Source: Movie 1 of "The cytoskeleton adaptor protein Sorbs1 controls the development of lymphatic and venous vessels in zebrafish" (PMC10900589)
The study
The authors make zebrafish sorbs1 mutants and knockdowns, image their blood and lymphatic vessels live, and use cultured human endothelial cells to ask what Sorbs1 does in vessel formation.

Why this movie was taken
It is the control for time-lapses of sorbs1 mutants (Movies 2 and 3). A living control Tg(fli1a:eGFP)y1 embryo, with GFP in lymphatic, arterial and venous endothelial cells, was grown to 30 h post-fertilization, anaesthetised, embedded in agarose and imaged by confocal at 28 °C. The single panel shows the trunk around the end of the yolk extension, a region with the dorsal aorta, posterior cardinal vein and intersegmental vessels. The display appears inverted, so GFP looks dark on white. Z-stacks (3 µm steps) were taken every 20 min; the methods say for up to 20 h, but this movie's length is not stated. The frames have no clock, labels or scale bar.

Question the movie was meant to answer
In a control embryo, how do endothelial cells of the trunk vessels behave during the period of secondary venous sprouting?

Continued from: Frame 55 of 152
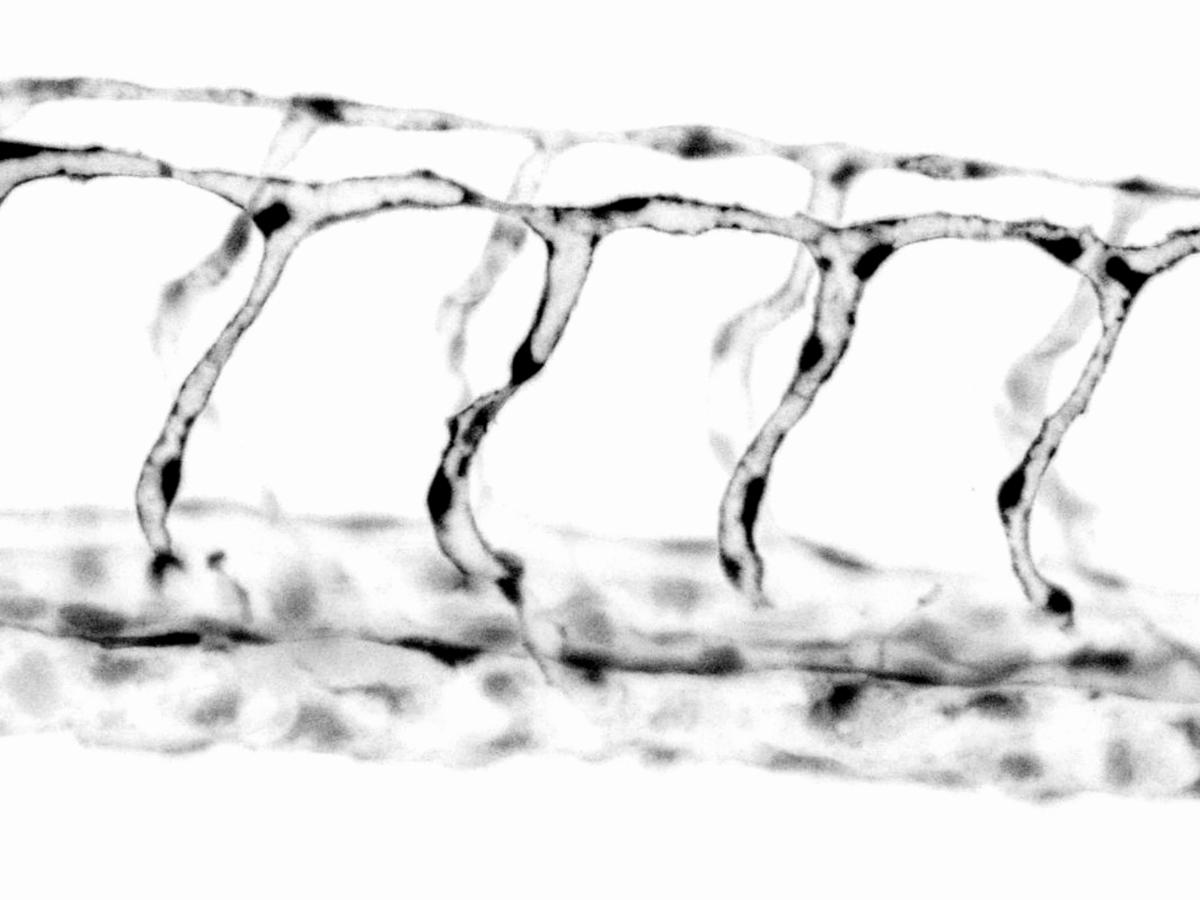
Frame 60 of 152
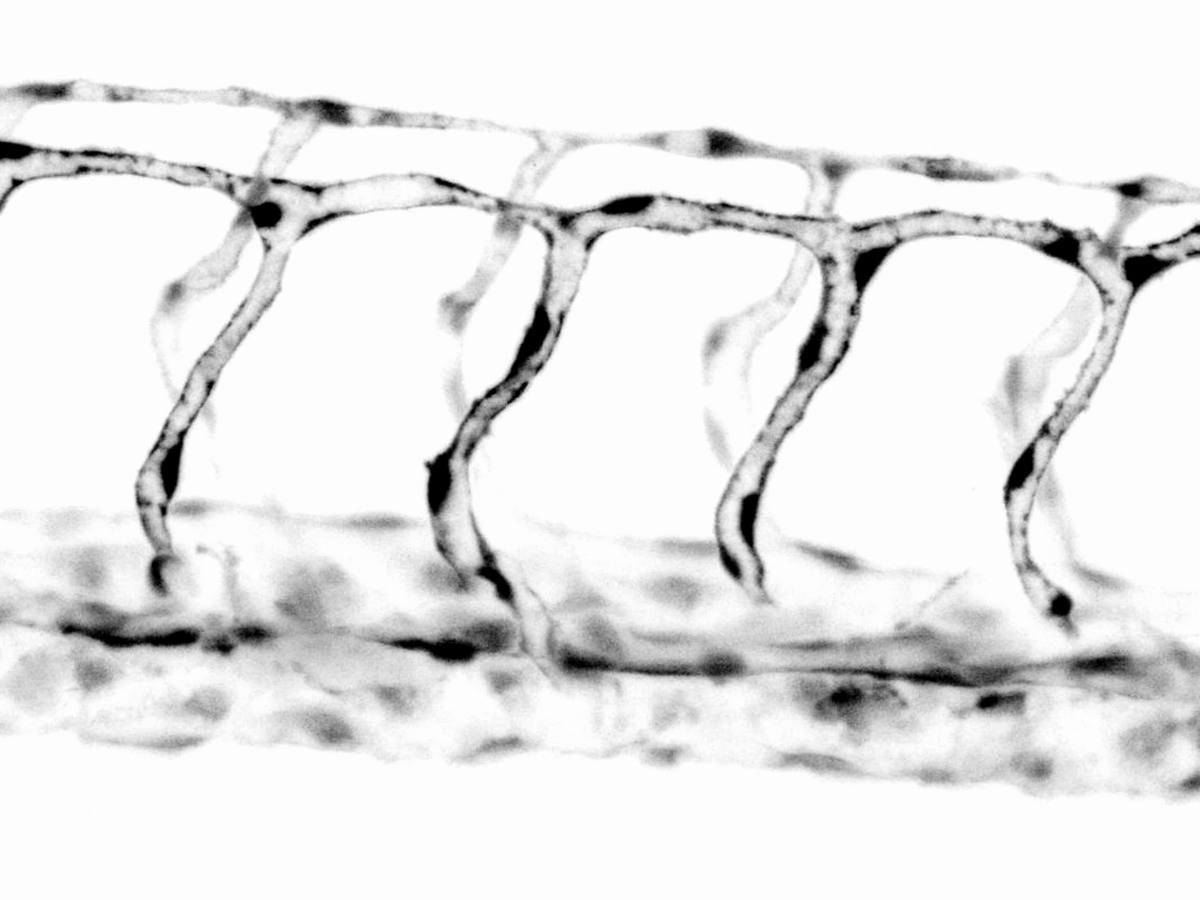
The cord-like intersegmental vessel has probably become one continuous tube. The upper cell that capped the dorsal lumen has stretched out along one wall, and a narrow pale channel now runs past it, through the formerly dense middle, into the basal lumen. Cell flattening around a connecting apical space, as in the neighbouring vessel, would explain this. The dorsal vessel's pinched link toward the first vessel also looks more open.

The venous connection is now much stronger: the thin-walled link has widened into a pale-cored tube with two walls, running from the vein to the vessel's base. It is probably lumenising, although a dense cell still sits at the junction and the arterial stub remains, so venous flow is unproven.

Near the first vessel, the suspected second sprout has lost its dense tip and is now a faint, branched process, so it looks more exploratory than I suggested. Farther along, the long, fine filopodium at the aorta–vein boundary has lengthened.

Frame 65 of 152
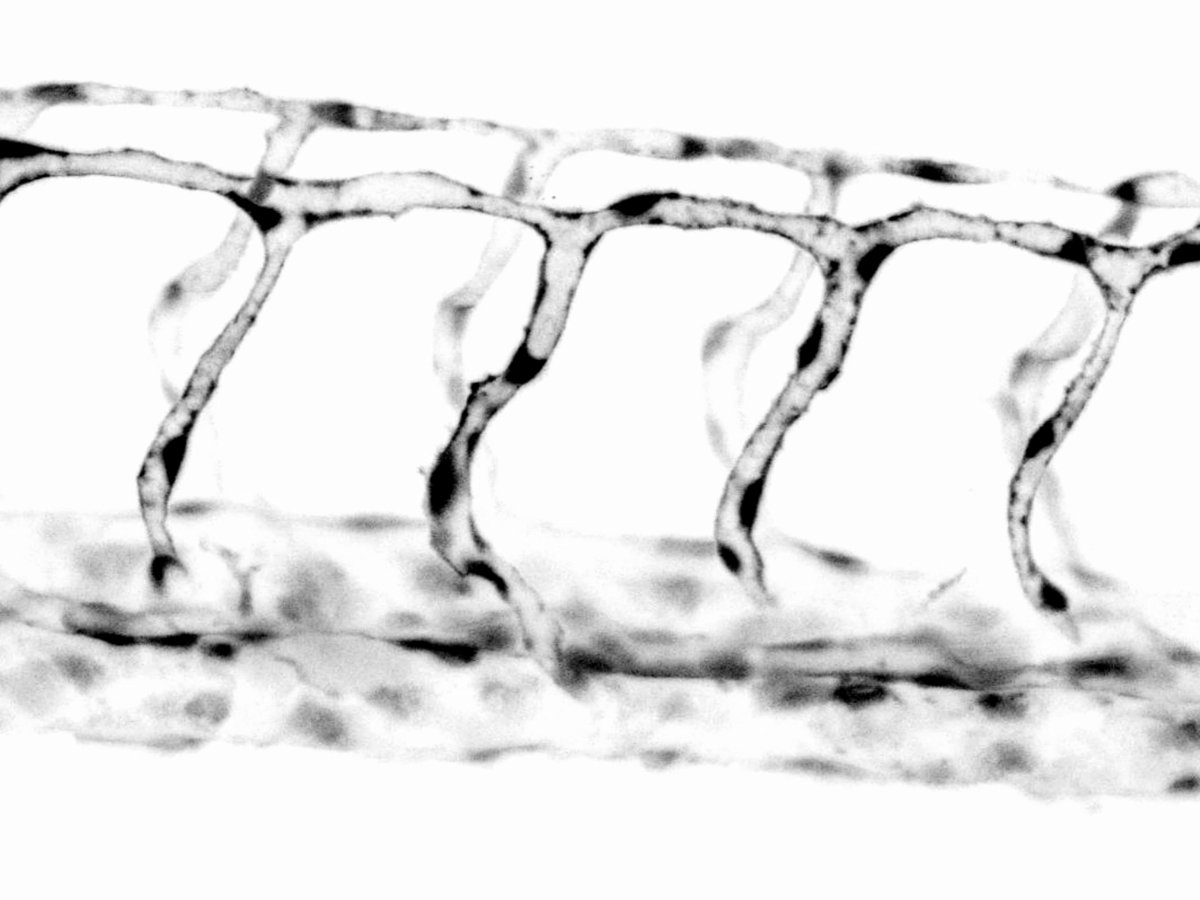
The venous connection is consolidating, while the vessel above it is still rearranging its lumen. The pale-cored link from the vein has kept its two walls and widened into a clearer tube at the intersegmental vessel's base, which favours lasting lumenisation over transient probing. Flow is still unproven, with dense endothelium at the junction.

Farther up, the elongated upper cell has become compact and moved ventrally, leaving a wide dorsal lumen that narrows sharply at the cell. I can no longer follow an open channel past it, so the continuous tube I proposed may have been brief or incomplete. Fluid pressure from the dorsal vessel may help push this cell downward, but active migration would look similar.

The last vessel's dorsal junction has ballooned as its upper stalk narrowed and a wall cell climbed dorsally; its rounded basal cell has stretched without visible daughters. Near the first vessel, the branched venous process has a denser stalk, so it persists, but has not advanced. The long filopodium farther along keeps its reach, although its base has become too faint to follow.

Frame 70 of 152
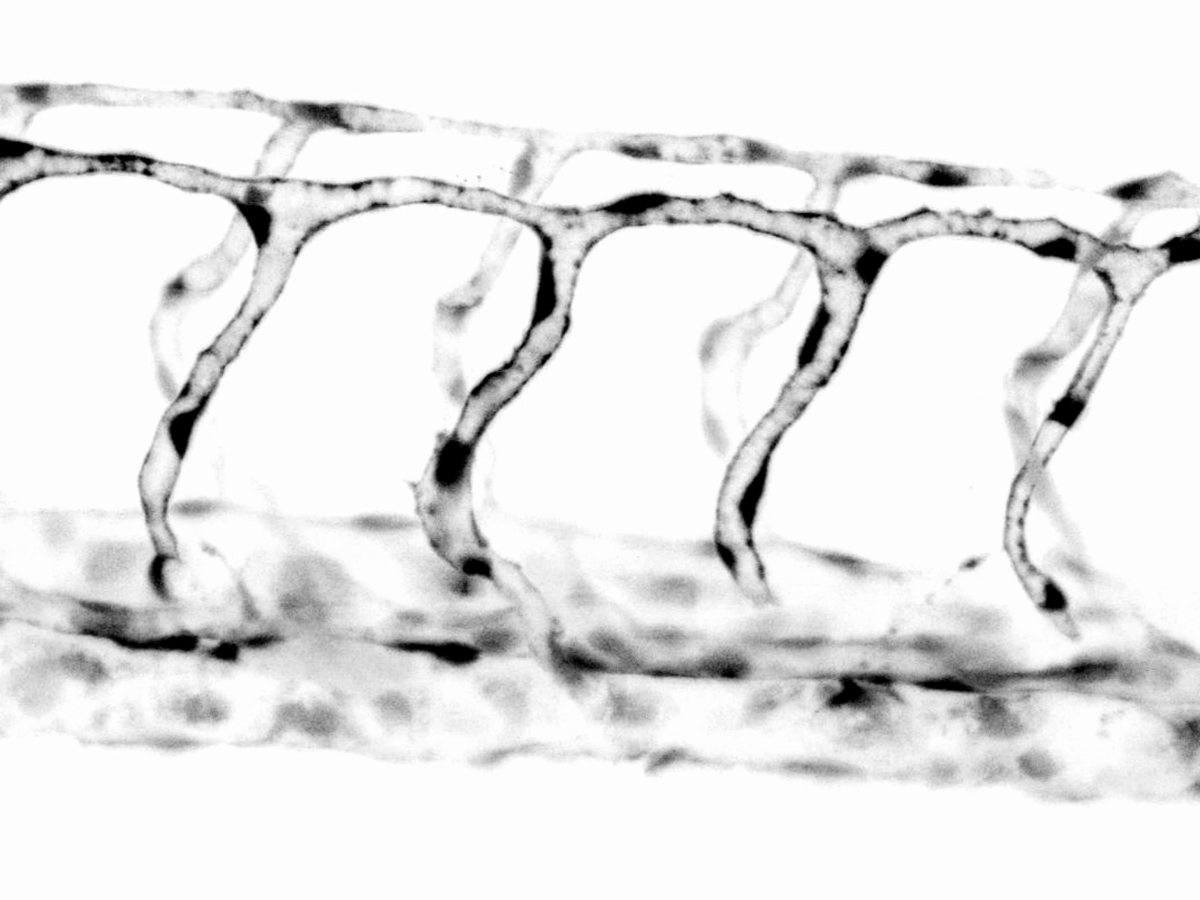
The cord-like intersegmental vessel is regaining an open path dorsally, and its remaining block now lies lower. The upper cell that plugged it has flattened along one wall and its body now lies much farther dorsally, leaving the dorsal lumen continuous past it and down to the lower cell. Such a reversal does not fit steady pressure from above; active shape change and migration, or a changing pressure balance, could explain it. The lower cell has become compact and now nearly spans the tube above a wider basal lumen, so through-flow is still doubtful. Below, the two-walled venous link persists, consistent with a stable connection, although a dense cell still sits at the junction.

Cells also shift within vessels that already have lumens. The first vessel's upper stalk has widened as its junctional cell moved onto the wall, while a cell in the last vessel has climbed farther dorsally and now appears to plug it.

Near the first vessel, the venous process has lost its side branches and become one smooth, fainter arc from the aorta–vein boundary toward the arterial base, so it has simplified without clearly retracting. The distant filopodium has reached farther dorsally and now has a dense tip on a faint, beaded trail, so it may be renewed sprouting or a detaching fragment.

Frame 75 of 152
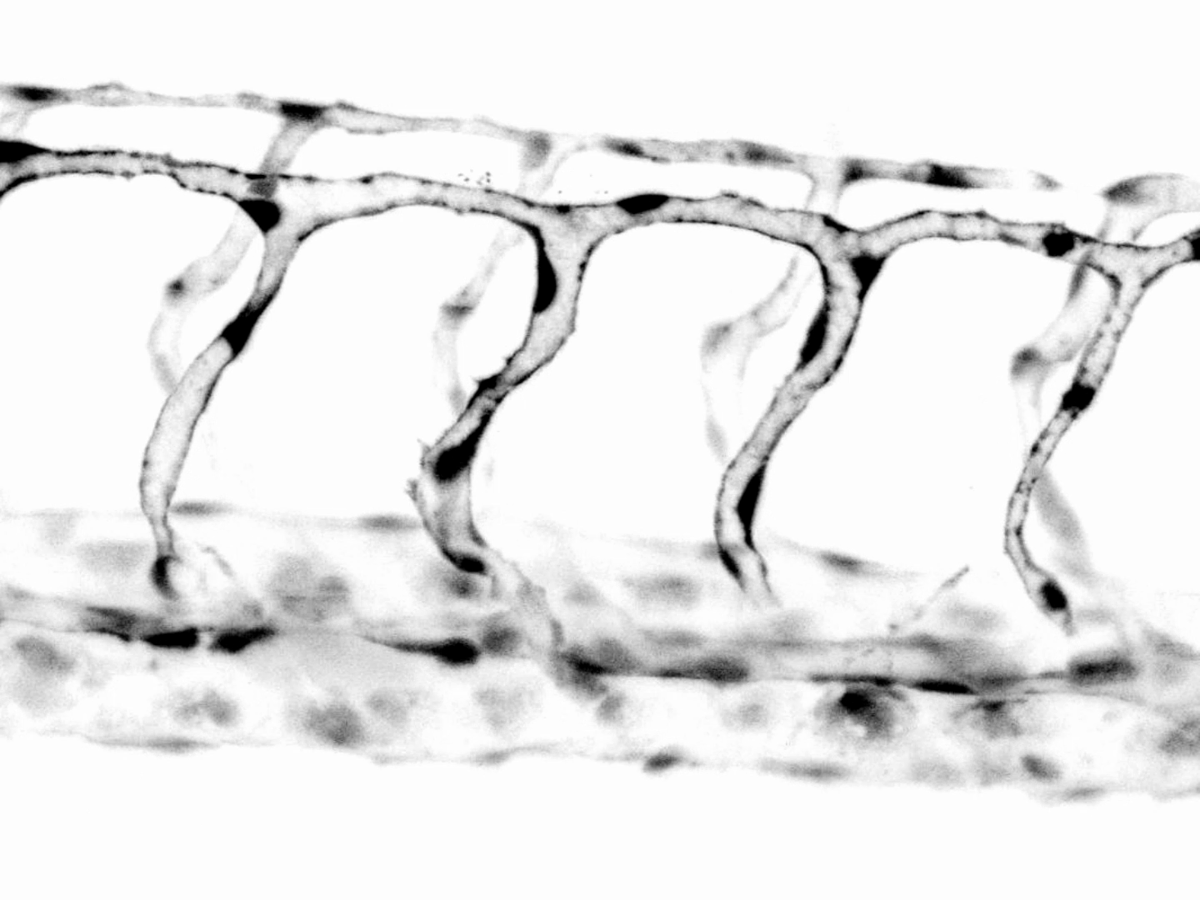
The endothelial cells are moving and changing shape inside tubes that have already formed, so lumens open and narrow without new vessels being added. In the first vessel, the lower cell body now lies about a third of the stalk's height farther dorsally, after what is probably a single 20-min step, and nearly spans the tube above a smooth, distended lumen. Migration along the wall may contribute, but so fast a shift above a swollen lumen would also fit fluid pressure pushing the cell up; the movie does not separate them. A thin channel past the cell may remain. In the last vessel, the lumen has widened above the plugging cell.

In the cord-like vessel, the lower cell has stretched along one wall and a narrow pale channel reappears beside it, weakening the case for a complete block there. Small spikes at its base suggest its wall is still exploratory. The two-walled venous link persists, though flow remains unproven.

The distant filopodium has lost its dense tip and is now a straight, finer process, so a detaching fragment looks less likely. The venous process near the first vessel remains as a faint arc reaching toward the arterial base.

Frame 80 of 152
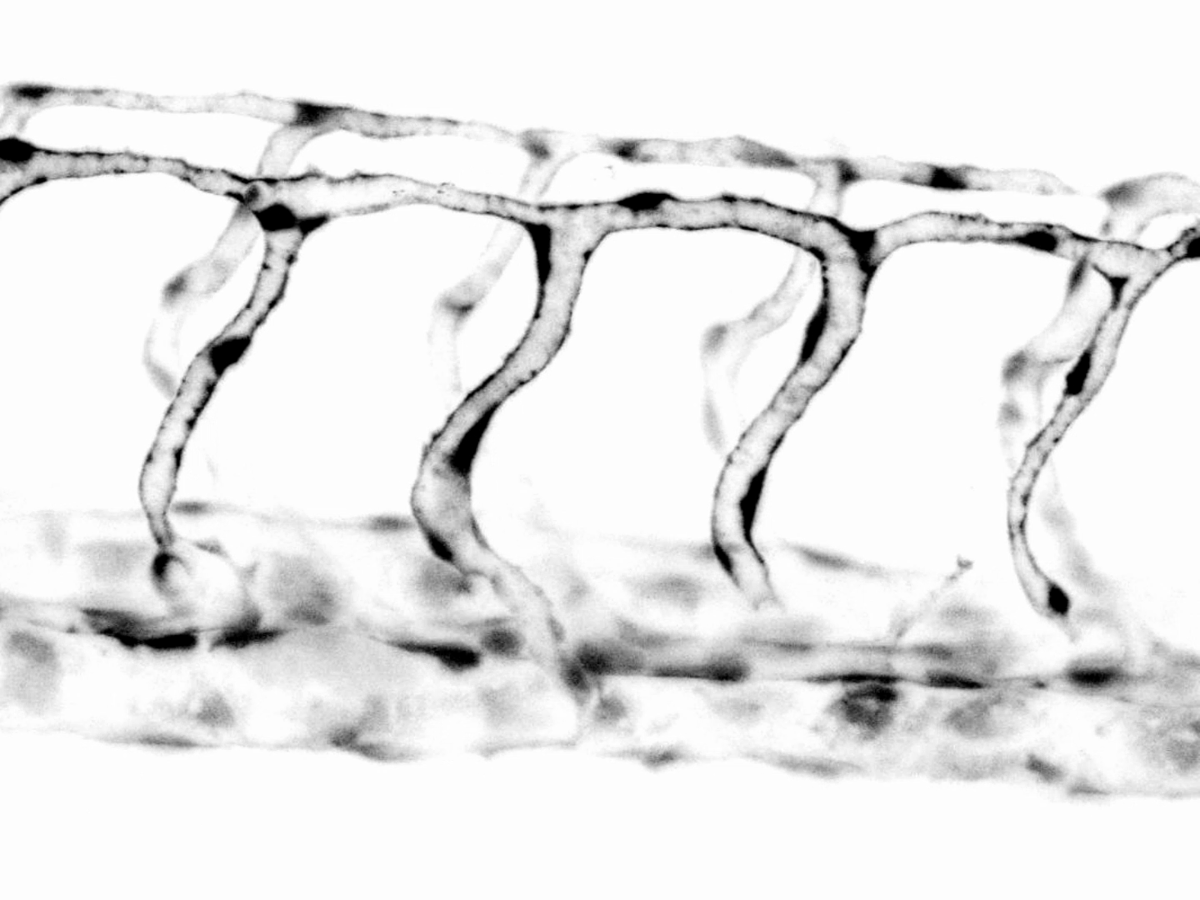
The cord-like intersegmental vessel now looks like an open tube from the dorsal vessel to the vein. Its lower cell has stretched along one wall, and the dense cell that sat at the venous junction has shifted up onto the opposite wall, so the basal lumen runs smoothly into the two-walled venous link. The spikes at its base have largely withdrawn, consistent with a settling wall. A small stub toward the aorta remains. In other zebrafish work, losing the arterial connection completes conversion to a vein; neither that loss nor flow is shown here.

Near the first vessel, the venous process now curves up to the arterial base and appears to touch it, probably a second contact, although overlap is possible. Above, that vessel's mid-stalk cell has moved against one wall, reopening a channel, but dense endothelium now spans its dorsal junction, through spreading or perhaps division. The plugging cell in the last vessel has also flattened. The distant filopodium persists with a small, spiky tip, so it is still probing.

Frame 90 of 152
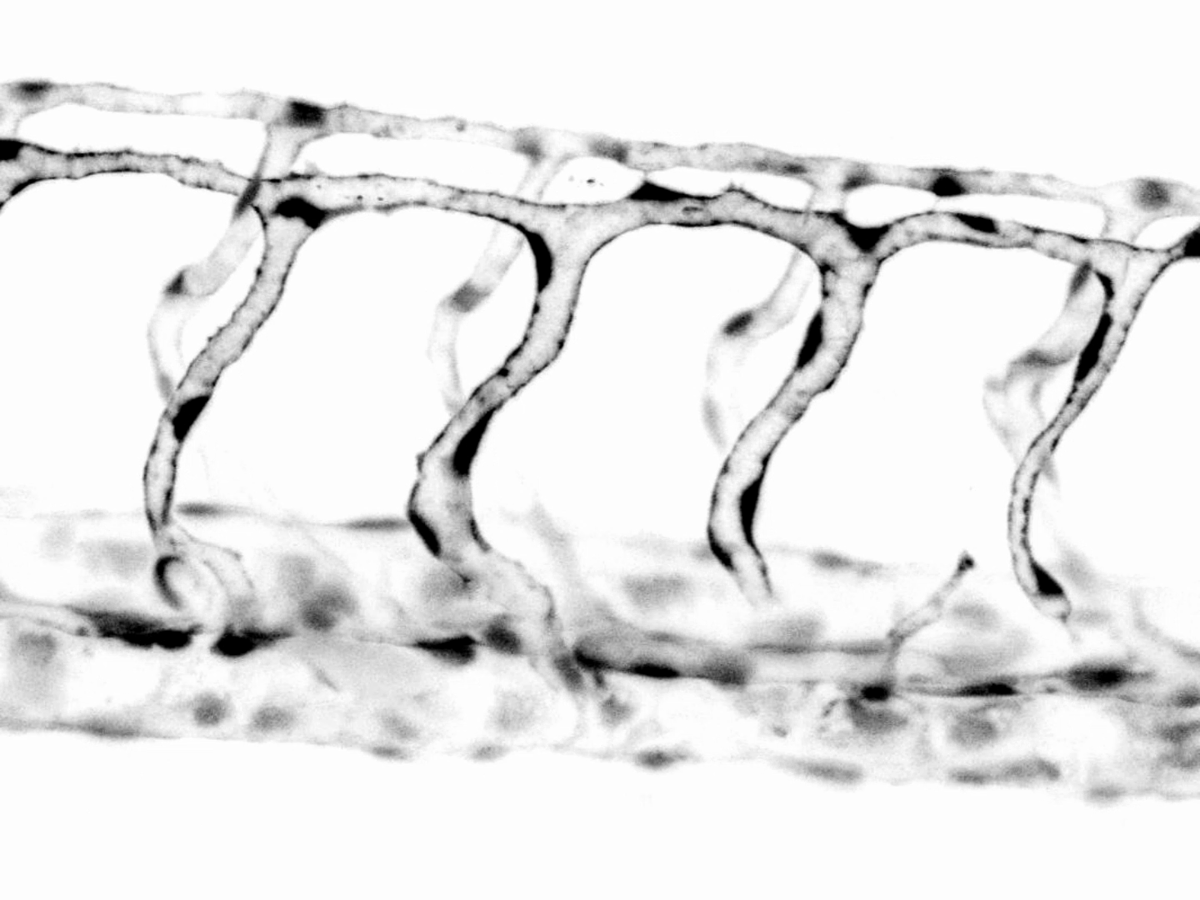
Venous sprouting is now progressing at all three sites. Near the first vessel, the thin process touching the arterial base has become a pale-cored strand with two walls, so a second venous connection is probably lumenising. The arterial root persists beside it as a ring, suggesting a dual aortic and venous link, with flow unproven. The distant filopodium has thickened into a strand continuous with a dense cell at the aorta–vein boundary. Its tip has barely advanced, so it is probably consolidating into a sprout; whether it will join a vessel or become a lymphatic precursor cannot be told. The cord-like vessel keeps its wide venous link.

In the first vessel, the mid-stalk cell has moved steadily back ventrally, leaving a broad lumen above it, while the junctional endothelium has flattened onto the wall and reopened the dorsal outlet. No daughters are clear, which favours spreading over my suggestion of division. The near-side dorsal vessel now bulges toward its far-side partner, perhaps beginning a cross-link, though overlap in projection could look the same.

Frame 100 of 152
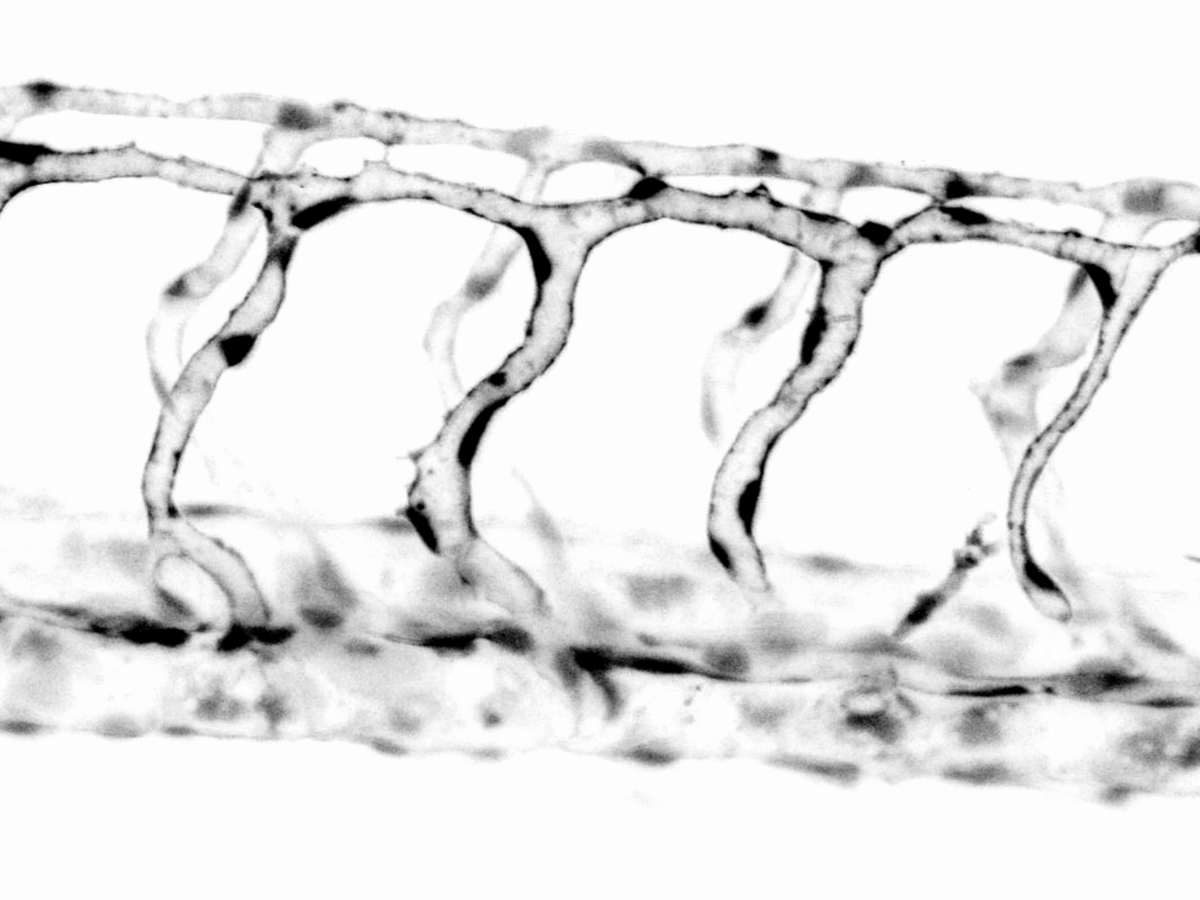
The vein is now supplying cells and probably lumen space to the intersegmental region. At the first vessel, the venous link has opened from a pale-cored strand into a wide, smooth-walled tube continuous with the stalk, so stable lumenisation is now likely. The arterial root remains as a looped side branch. In other work, future arteries as well as future veins pass through such a three-way stage (PMC6737902), so this vessel's fate is still open and flow is unproven. The distant sprout first thickened along its length. A dense cell body now lies partway up it, the dense base at the vein has largely gone and the tip is branched and farther dorsal, so a venous cell has probably migrated out behind its filopodia.

The first vessel's mid-stalk cell has reversed again, briefly spanning the tube before climbing dorsally. Below it the lumen has widened, but this cell and new dense endothelium below the dorsal junction may now restrict the outlet. In the last vessel, the wall cell has climbed to the dorsal junction before any venous contact.

A fine process now bridges the two dorsal vessels between the first two intersegmental vessels, strengthening the case for cross-linking, while new spikes roughen the cord-like vessel's base.

